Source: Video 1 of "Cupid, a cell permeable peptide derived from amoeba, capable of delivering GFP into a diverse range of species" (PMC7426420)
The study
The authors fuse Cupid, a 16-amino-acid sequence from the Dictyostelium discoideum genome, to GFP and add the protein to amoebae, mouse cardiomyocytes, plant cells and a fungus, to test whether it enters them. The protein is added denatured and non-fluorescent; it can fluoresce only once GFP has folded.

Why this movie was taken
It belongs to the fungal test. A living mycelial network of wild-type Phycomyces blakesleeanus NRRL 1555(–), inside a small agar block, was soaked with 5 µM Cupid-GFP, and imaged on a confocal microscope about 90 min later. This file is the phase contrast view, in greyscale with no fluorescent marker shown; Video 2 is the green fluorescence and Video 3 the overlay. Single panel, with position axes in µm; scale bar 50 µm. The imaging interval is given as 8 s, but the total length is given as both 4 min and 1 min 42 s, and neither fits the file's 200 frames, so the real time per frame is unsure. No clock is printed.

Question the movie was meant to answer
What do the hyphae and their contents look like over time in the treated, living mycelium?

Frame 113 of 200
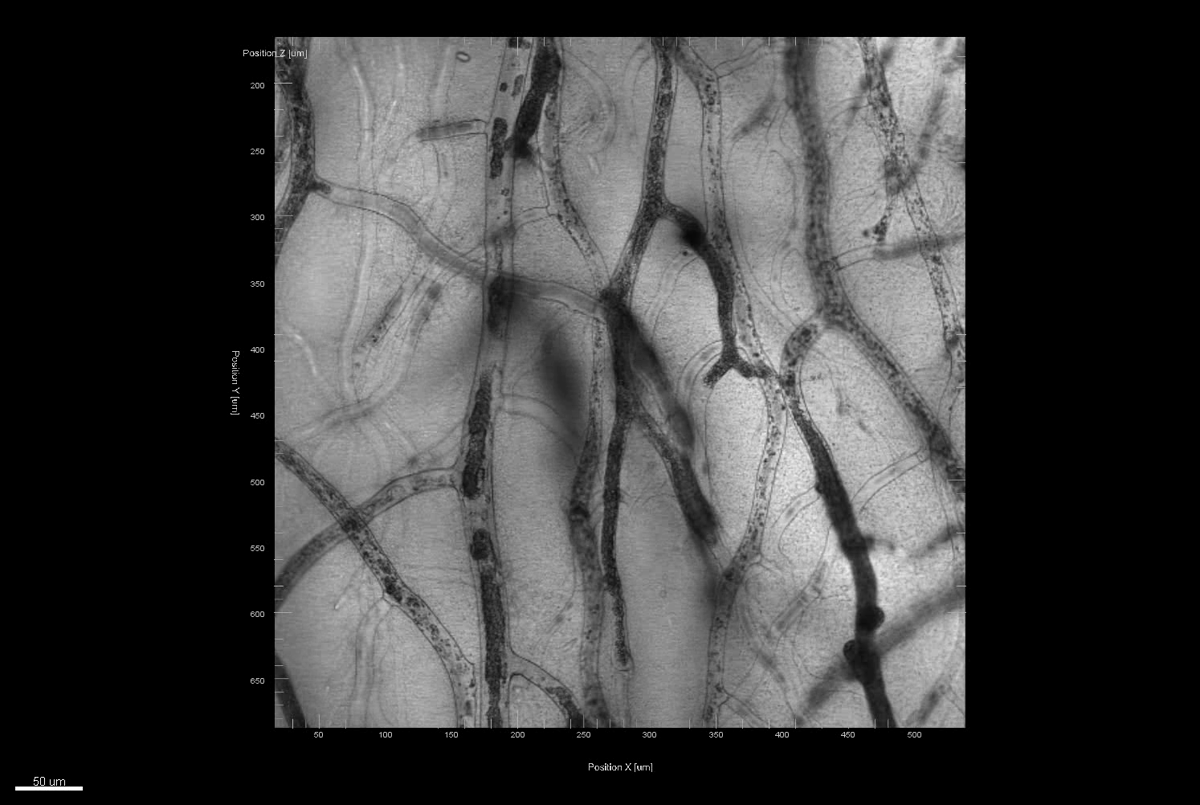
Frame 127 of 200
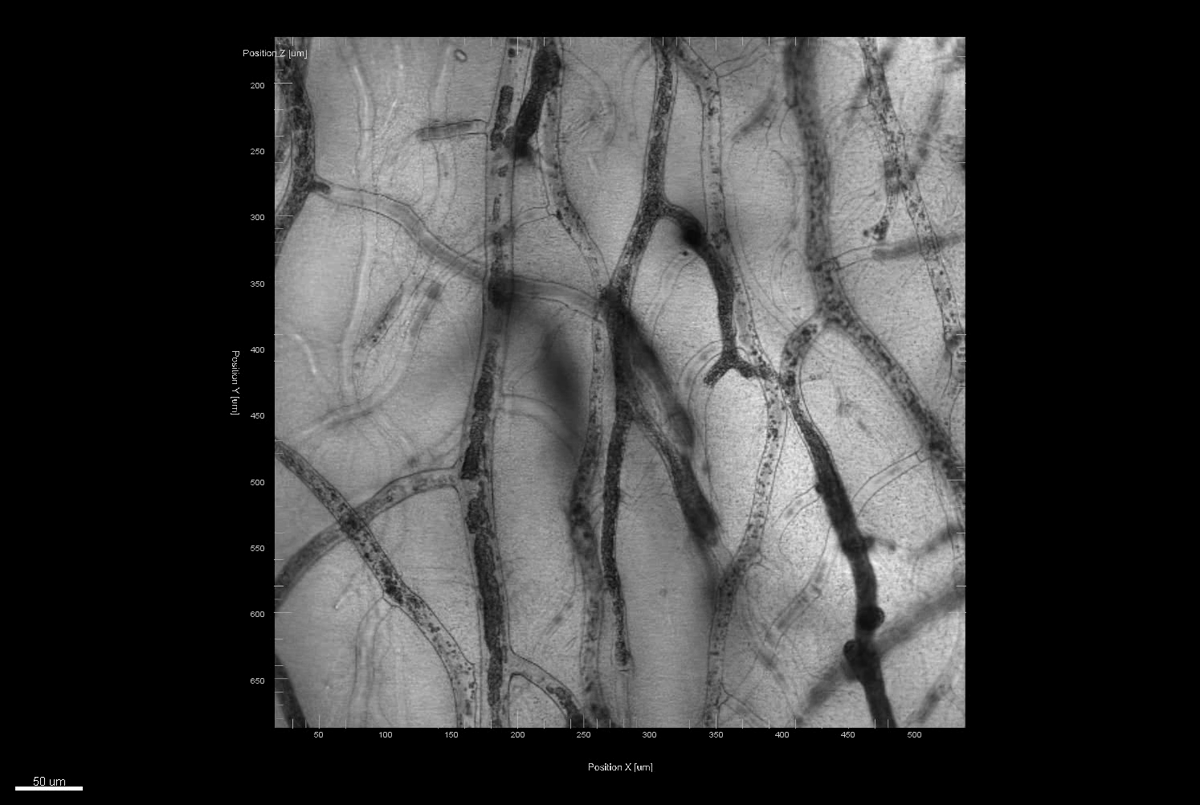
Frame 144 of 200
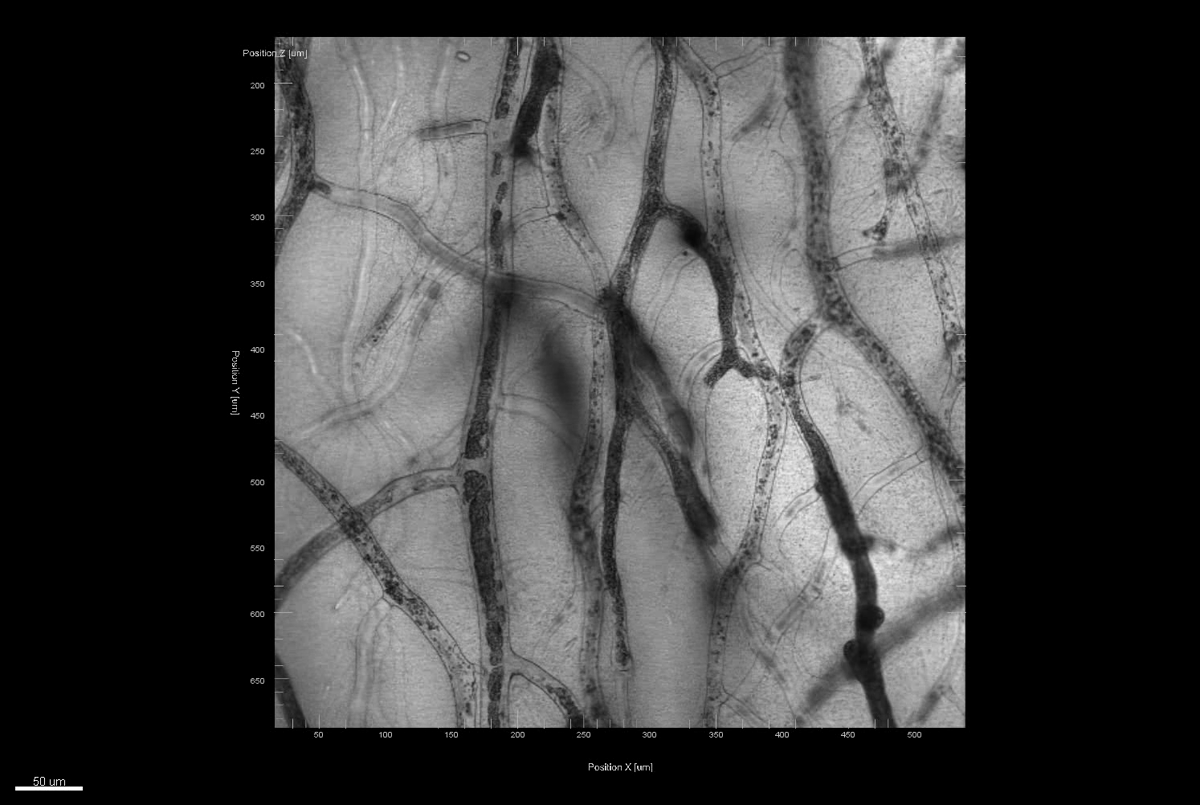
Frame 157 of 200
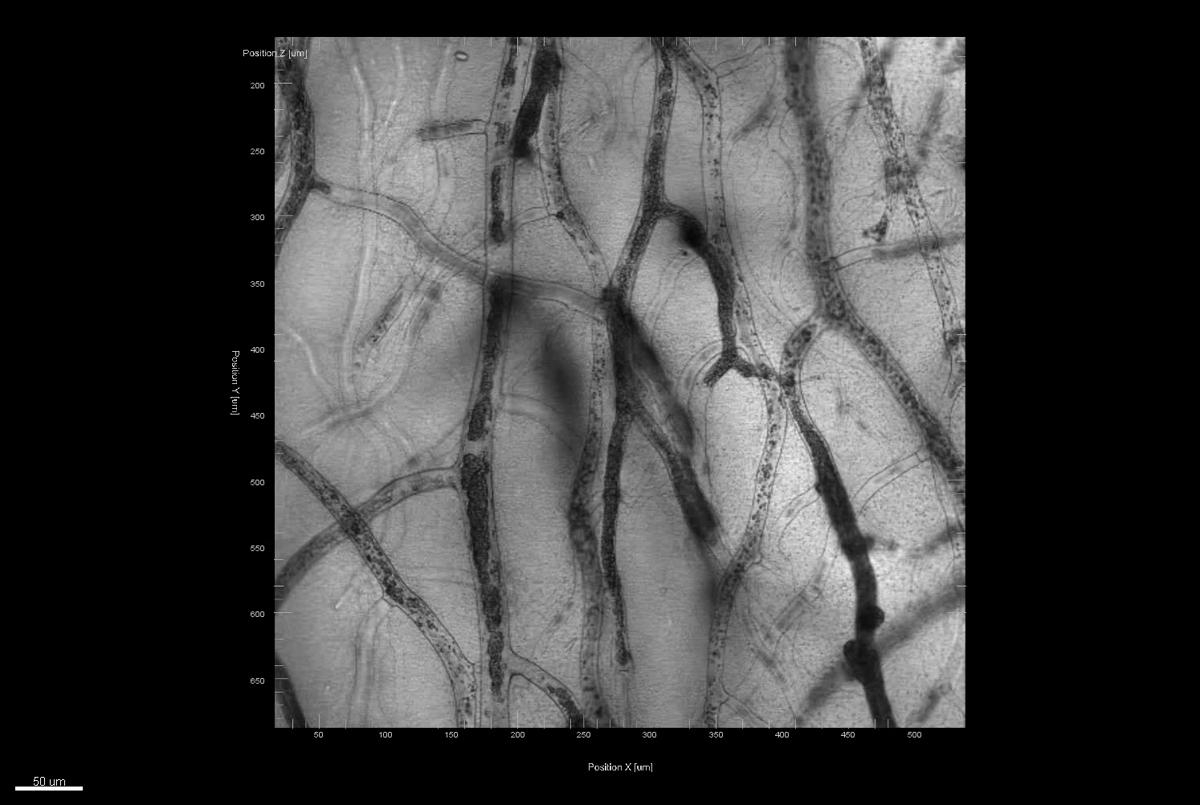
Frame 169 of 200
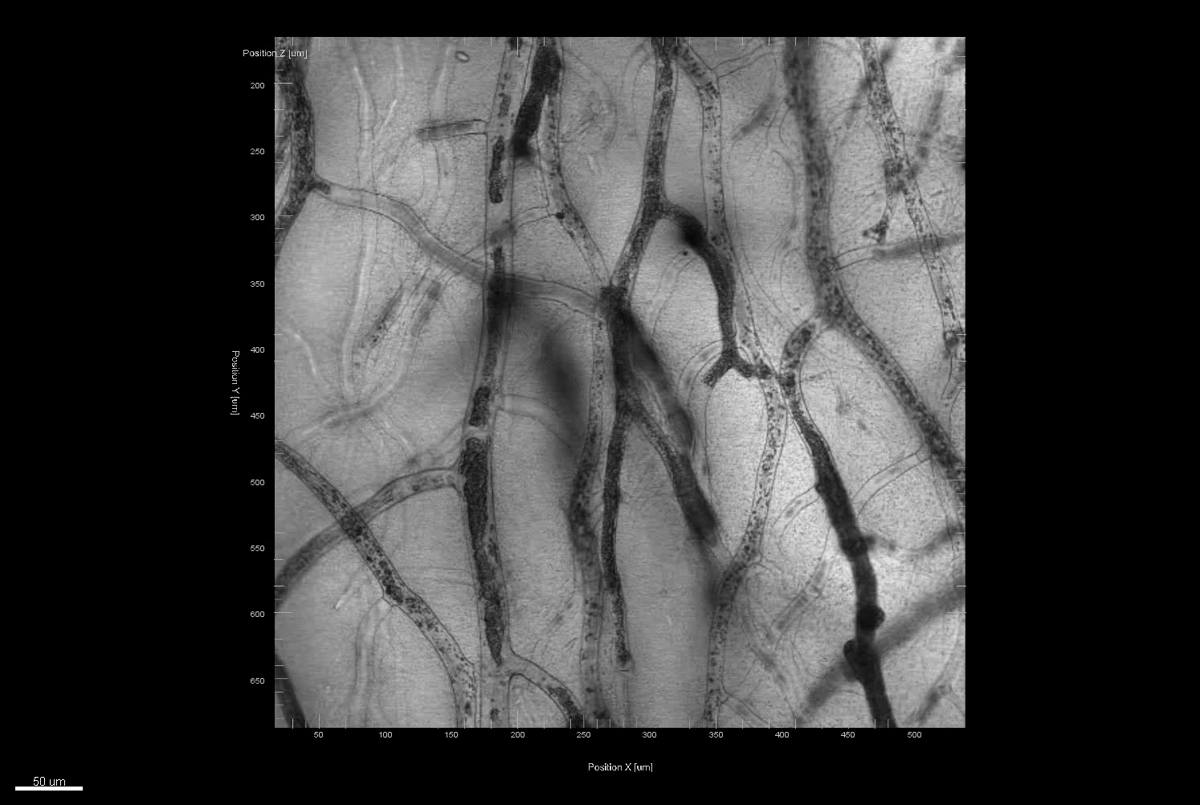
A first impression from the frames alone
Whole cytoplasmic clumps, not only fine granules, travel against the main stream and pass oncoming masses. Seen: the notes track a sizeable clump moving about 40 µm backward between frames 113 and 127. A second small clump returns from near the stub branch, meets the spindle around frame 144, slides alongside it by frame 157 and lies behind it by frame 169. Neither stream visibly stops the other. Established: one pressure-driven flow cannot carry material both ways in one lumen. Inference: clumps this large suggest a coherent counter-stream of wall cytoplasm dragged by motors, rather than single organelles walking on tracks. The counter-movers also cover more distance per frame (about 2.5-3.5 µm) than the forward masses (about 1.5-2 µm), although flow near a stationary wall should be slowest in pressure flow. The frame interval is disputed, so the speed cannot yet be compared with known motors.

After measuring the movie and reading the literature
Clumps pass oncoming traffic inside a fungal tube
In one living fungal tube, two clumps of dark cell contents travelled against the main stream and both slid past an oncoming clump; at the next oncoming mass one got through and the other appears to have been carried back.

What cannot be tested comes first: there is no z-stack, inhibitor, untreated movie or agreed frame interval, so the drive behind this movement is open.

The question was whether whole clumps, not just granules, run against the main stream of a Phycomyces hypha and get past oncoming masses. In one hypha of five examined, they do. Kymographs show broad dark bands moving up the image and, mainly at right, sharp dark bands moving down. The named clump was followed without constraint for 109 um between frames 104 and 150, at 2.4 um per frame in both phase and green. A constrained path continues it, but beyond frame 175 it is unsafe. Stills show two counter-moving clumps, and both slide past the same ragged oncoming clump, at 130-138 and 136-140. At the next mass, the spindle, one merges at 146-157 and an isolated body is behind by 163-169; the other joins near 142 and appears to be carried back. That return rests on one event, and on identity kept through a merger. The reader's two clumps (113-127 and 144-169) are most likely one. It slows to about 1.4 um per frame at the spindle, so the encounter is not free of effect.

Contact and shape change favour one lumen (90%). The green image agrees but is the same recording (lag-zero correlation 0.92), not a repeat.

Forward speed is nearly flat across the tube, 1.7 to 1.2 um per frame; backward motion is commonest at the right edge, median 2.45. One pressure-driven flow does not predict this. A driven counter-stream is possible, but the clump drifts to mid-width, and granules also run backward through left and centre; singly hauled bodies remain a serious rival. 'Cytoplasm' is unsafe for the clumps, which are dark in GFP.

Fine opposed tracks are visible in three of four other hyphae, without established clump passing.

The source paper already states anterograde and retrograde movement and plots none of it; Figure 5 has stills only, and the supplement only a legend. Most of 1,600 mycorrhizal videos show antiparallel streams and abrupt switching, and oomycete nuclei can travel against flow. Two-way flow is therefore known. What is left is a resolved case, in another fungus, of two large clumps passing an oncoming one, with one apparent capture.

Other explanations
1. Second overlapping hypha: 6%. Against: one pair of walls encloses both; clumps touch and deform; S2 drifts to mid-width; both directions appear in the confocal green image. For: no z-stack; the dark objects could shadow from another depth.
2. Misidentified clumps: under 5% for opposite motion itself; about 25% for S1's return, because it merges with the spindle; substantial for S2 after frame 175.
3. Interpolated, repeated or drifting frames: about 1%.
4. Single large organelles or aggregates hauled by motors with no moving stream: 35%. Fits lone granule tracks and S2's drift; fits less well the shared right-side preference.
5. Pressure-driven main flow with passive return flow in a dead-ended tube: 15%. Tracks cross most of the field without a turnaround end, but the tube's ends are outside it.
6. Effect of peptide or coverslip pressure on amount or speed: cannot be excluded, no untreated movie. Two-way flow in mycorrhizal fungi without this treatment makes it an unlikely sole cause.

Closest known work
Nearest: PMC11882455 (opened; Nature 2025, arbuscular mycorrhizal fungi): most of 1,600 bright-field videos show simultaneous antiparallel streams within each hypha and abrupt direction switching; mechanism left open. Same: two-way flow in one hypha, by kymograph. Differs: other fungi, particle trajectories; no clump-against-clump encounters in the passages read.
PMC7426420 (source; opened): same movie, two-way movement stated in words, unmeasured.
PMC6775453 (opened; Phytophthora, an oomycete): nuclei carried with flow or moving opposite to it, with switches between the two; benomyl reduced active movement. Single nuclei, not clumps.
PMC9637149 (opened by word search; lipid droplets in Phycomyces): no streaming in the passages returned.
PMC3869923 (Aspergillus; abstract only): patches move both ways.
Left as new: a resolved Phycomyces case of 2 large clumps passing an oncoming clump, with one apparent capture. Older Phycomyces streaming literature was not reachable.

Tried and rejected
Retracted on checking: the -1.75 um/frame in a check that I first gave as S1's outgoing limb. That follower was seeded on S2's path at frame 150, went down to y 220 and was then swept up with a forward mass; it does not measure S1. No S1 track was measured.
Against the other reversals: two more Vs in the right-side kymograph (near frames 103 and 113) were not traced as single objects. Their incoming limbs did not hold in green (slopes 0.10 and -0.88 um/frame, wrong direction), and a V in one band can be two objects; only the outgoing limb near 113 agreed in phase and green (-1.61, -1.67). They are not counted.
Other negatives: shear-variance scan gave backward scores of only 1.1-1.7. Spectra give backward energy fractions 0.08 left, 0.19 centre, 0.44 right (phase), but the backward density at left is at the noise level, and the green backward peak at right is weak (1.8). In the four other hyphae fractions of 0.21-0.57 are not evidence alone, since isotropic noise gives 0.5; the claim there rests on visible tracks. The reader's 2.5-3.5 um/frame is high for S2. No um/s is given: 200 frames in 102 s or 4 min would be 0.51 or 1.2 s/frame, unverified.

